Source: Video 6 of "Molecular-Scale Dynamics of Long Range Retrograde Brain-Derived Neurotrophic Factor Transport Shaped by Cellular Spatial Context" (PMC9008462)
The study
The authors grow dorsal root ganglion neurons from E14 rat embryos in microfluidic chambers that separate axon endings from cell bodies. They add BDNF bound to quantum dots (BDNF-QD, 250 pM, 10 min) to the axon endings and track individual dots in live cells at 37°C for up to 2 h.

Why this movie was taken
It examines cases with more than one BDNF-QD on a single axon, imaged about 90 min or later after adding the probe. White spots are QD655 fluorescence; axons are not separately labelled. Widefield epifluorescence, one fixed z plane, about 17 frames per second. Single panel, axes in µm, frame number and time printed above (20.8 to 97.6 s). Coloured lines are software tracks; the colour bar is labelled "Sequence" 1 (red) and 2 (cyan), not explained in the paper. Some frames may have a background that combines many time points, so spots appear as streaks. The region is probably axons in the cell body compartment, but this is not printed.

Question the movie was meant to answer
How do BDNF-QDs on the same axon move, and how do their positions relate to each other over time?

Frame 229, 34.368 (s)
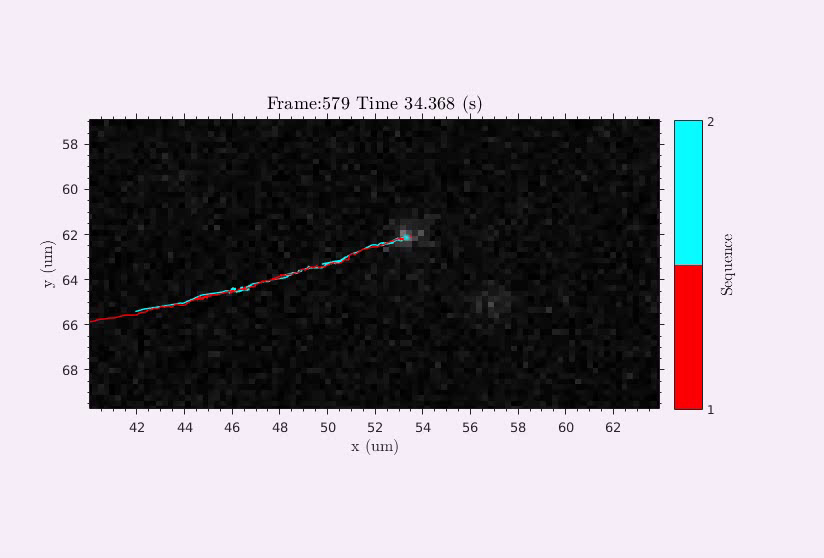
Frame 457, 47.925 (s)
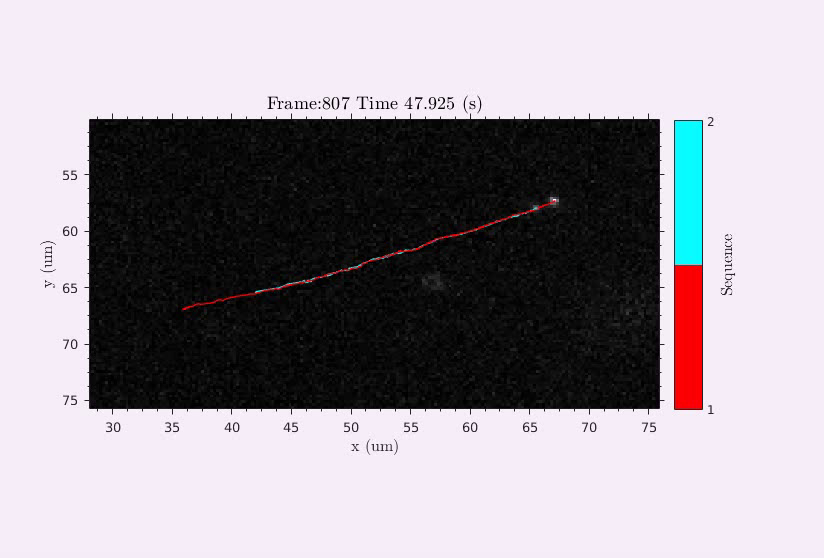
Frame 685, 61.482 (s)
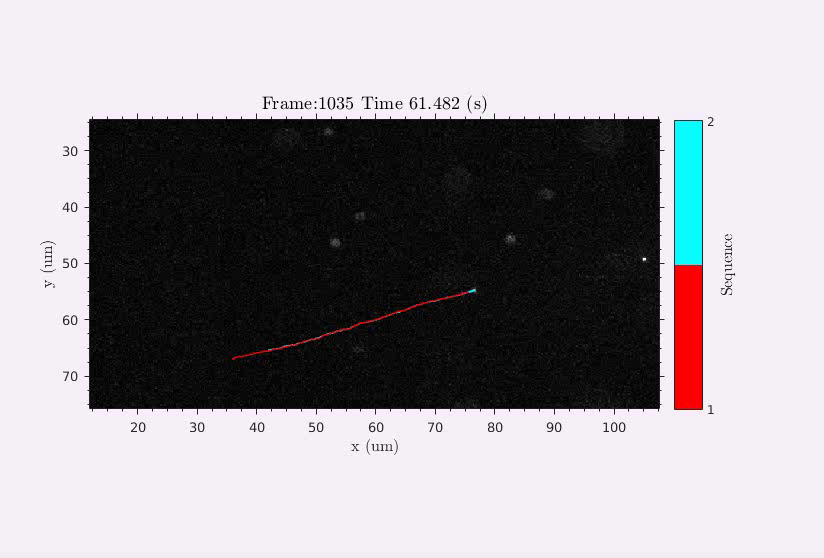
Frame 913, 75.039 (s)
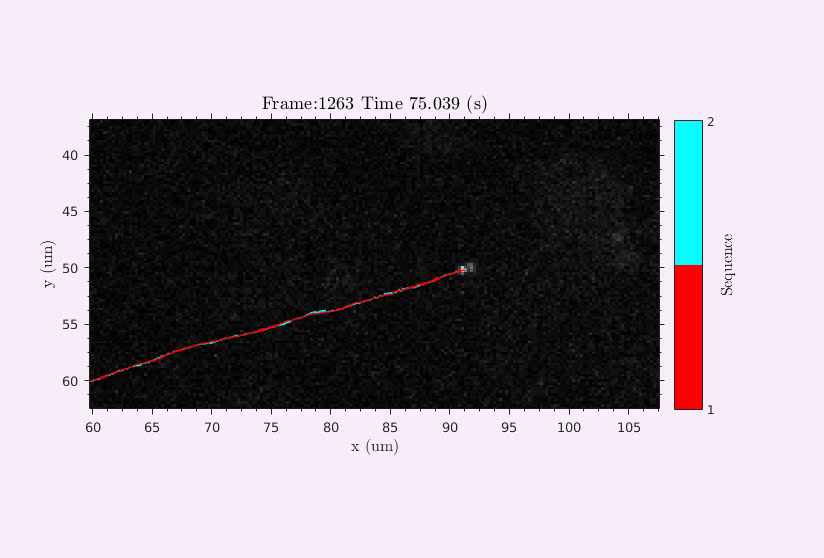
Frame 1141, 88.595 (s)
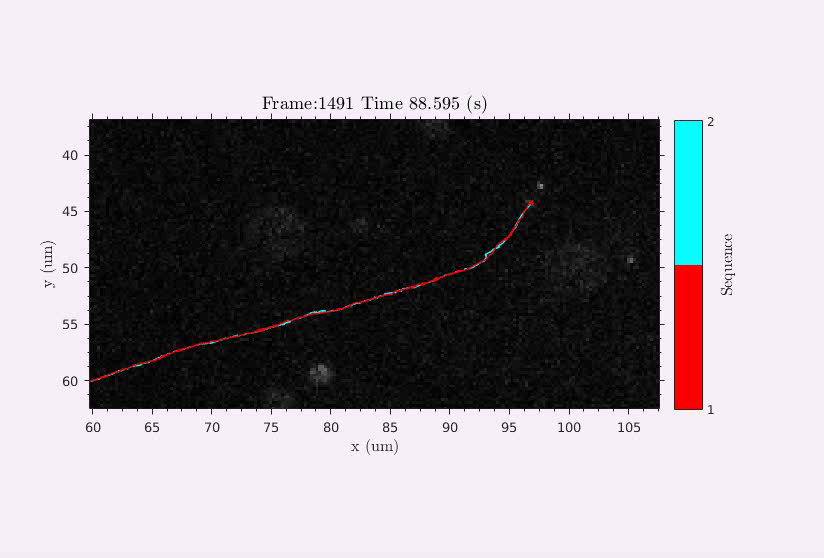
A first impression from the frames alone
The leader recoils by 0.5-1 µm after pulling about 2 µm ahead, while the follower stays still or creeps forward. Seen: on about four occasions the front spot stops and moves backward at or near the maximum gap, mostly while the two spots are resolved. The clearest sequence is about 83-88 s: run ahead, slip back to contact, separate again. Known: dynein detachment, kinesin opposition and stretched membrane tubules can all give brief reversals. Inference: reversals tied to gap size and not to place would be the mechanical signature of an elastic link. Random motor reversals should occur equally at small gaps.

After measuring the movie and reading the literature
Front cargo of a travelling pair slips back
In one film, two labelled growth-factor cargoes travel down a nerve fibre never more than about 2 µm apart, and the front one sometimes backs up by 0.5-1.2 µm while the rear one holds still or moves on; whether a stretched link pulls it back is not shown.

Stated first: no test here can show the cause. There is one pair in one movie, no label for membrane, motors or a link, no second pair in a movie I opened, and only every fourth frame.

Two BDNF quantum dots run toward the cell body along one axon. I followed both in the raw pixels, since the drawn tracks swap identity and trail the front spot. In 254 of 254 usable frames the gap is at most 2.06 µm, over about 71 µm of path.

The observation is partly right. Of the four occasions named, two fit. At 86.5-87.2 s the front slips 1.17 µm while the rear moves 0.04 µm; at 41 s the front slips 0.71 µm as the rear creeps on. At 56-58 s the follower slips too, and at 92.6-93.6 s both go back. Of eight front reversals of at least 0.5 µm, four are in focus with a still or advancing rear. Brief slips are less certain than they look: front noise is 0.19 µm against 0.08 µm, and after median filtering of focused frames only two front reversals and one rear reversal remain. The 86.5 s slip survives every check.

The elastic reading is not settled. For it, front speed falls with the gap two frames earlier, even above 0.9 µm (rho -0.26, p 0.007), though not clearly at one frame (p 0.13). Against it, backward steps are not clearly commoner at large than at medium gaps (p 0.63 and 0.10), the rear does not speed up, and at 60 s the rear leads a reversal that widens the gap. Seventeen of 27 closings are rear catch-up. The 86.5 s slip is straight at 1.6 µm/s, but four points cannot exclude a curve. Geometry also matters: a leader near its partner cannot back up far and still lead.

Lone dots reverse too, one by 2.64 µm, but rarely: two reversals of 0.5 µm or more in 13 tracks and about 237 s, against about four in 77 s for the pair's drawn front. Swapped identities may inflate the latter.

The paper already reports the 2 µm limit, loose coupling, unshared pauses and a dot moving to and fro beside a still one, and Fig 7A plots leader reversals. The nearest outside paper, PMC4674899, shows much faster jumps of single tethered endosomes. What is left is a measured leader slip in one bounded pair.

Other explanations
1. Elastic link under tension: about 20%. For: front velocity falls with gap, including at gap >=0.9 µm at lag 2; 7 of 8 front reversals >=0.5 µm start at 1.63-1.94 µm. Against: no rise in rear velocity, step counts not clearly different, slow linear motion at 86.5 s, rear-led reversal with widening gap at 60 s, and 17 of 27 closings come from rear catch-up.

2. Geometry of labelling (can act with any other; about 50% as a real contributor). The leader is by definition in front and spots merge near 0.4 µm, so a 0.5-1 µm slip past a still follower can only start from a large gap.

3. Independent cargoes with random reversals: about 10%. For: a lone dot in Video 3 ran back 2.64 µm; Video 5 shows loops of roughly 0.5 µm by eye. Against: the gap bound, and lone reversals are rare.

4. Obstacle at a place on the axon: under 10%, untested with other dots.

5. Noise, blinking, focus: explains part of the small-step excess of the front (29 vs 7 backward steps), since front noise is more than twice the rear's. It does not explain 86.5 s, seen in consecutive raw frames.

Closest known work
PMC9008462 (source, opened in passages): nearest. Same pair, 2 µm bound, one dot moving to and fro near a still one, plotted reversals. Left as new: which dot backs up, by how much, and the gap dependence, in one pair.

PMC4674899 (opened): endosomes held by a laser-induced elastic tether stall and jump back 0.54 µm on average, up to 1.5 µm, at speeds up to 100 µm/s; slower kinesin-type reversals are noted. Same: axonal retrograde cargo and slip size. Differs: single cargo, tether to microtubule, faster jumps; its quantum-dot endosomes rarely jump.

PMC4735336 (opened): 'little steps backwards' of retrograde NGF/proNGF vesicles in DRG axons; no pair.

PMC6385319 and PMC5427517 were seen in search only. Seven searches of open titles and abstracts found no paper on leader recoil in paired axonal endosomes.

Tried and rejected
First tracking took leftover overlay for the rear spot at 60-65 and 70-72 s; corrected, and 25-31.8, 63.3-65.3 and 70-72.3 s left out. Stage drift rejected for 55-62 and 84-90 s; not settled at 92-93 s. Stretched link pulling the rear forward: no relation found. The claim that the leader makes many more small backward steps is withdrawn as evidence, because its position noise is larger. Exponential versus linear recoil: too few points. Lone-dot rates come from smoothed tracks projected on x, so they are lower limits; the pair's drawn tracks were measured in a similar way as a control.

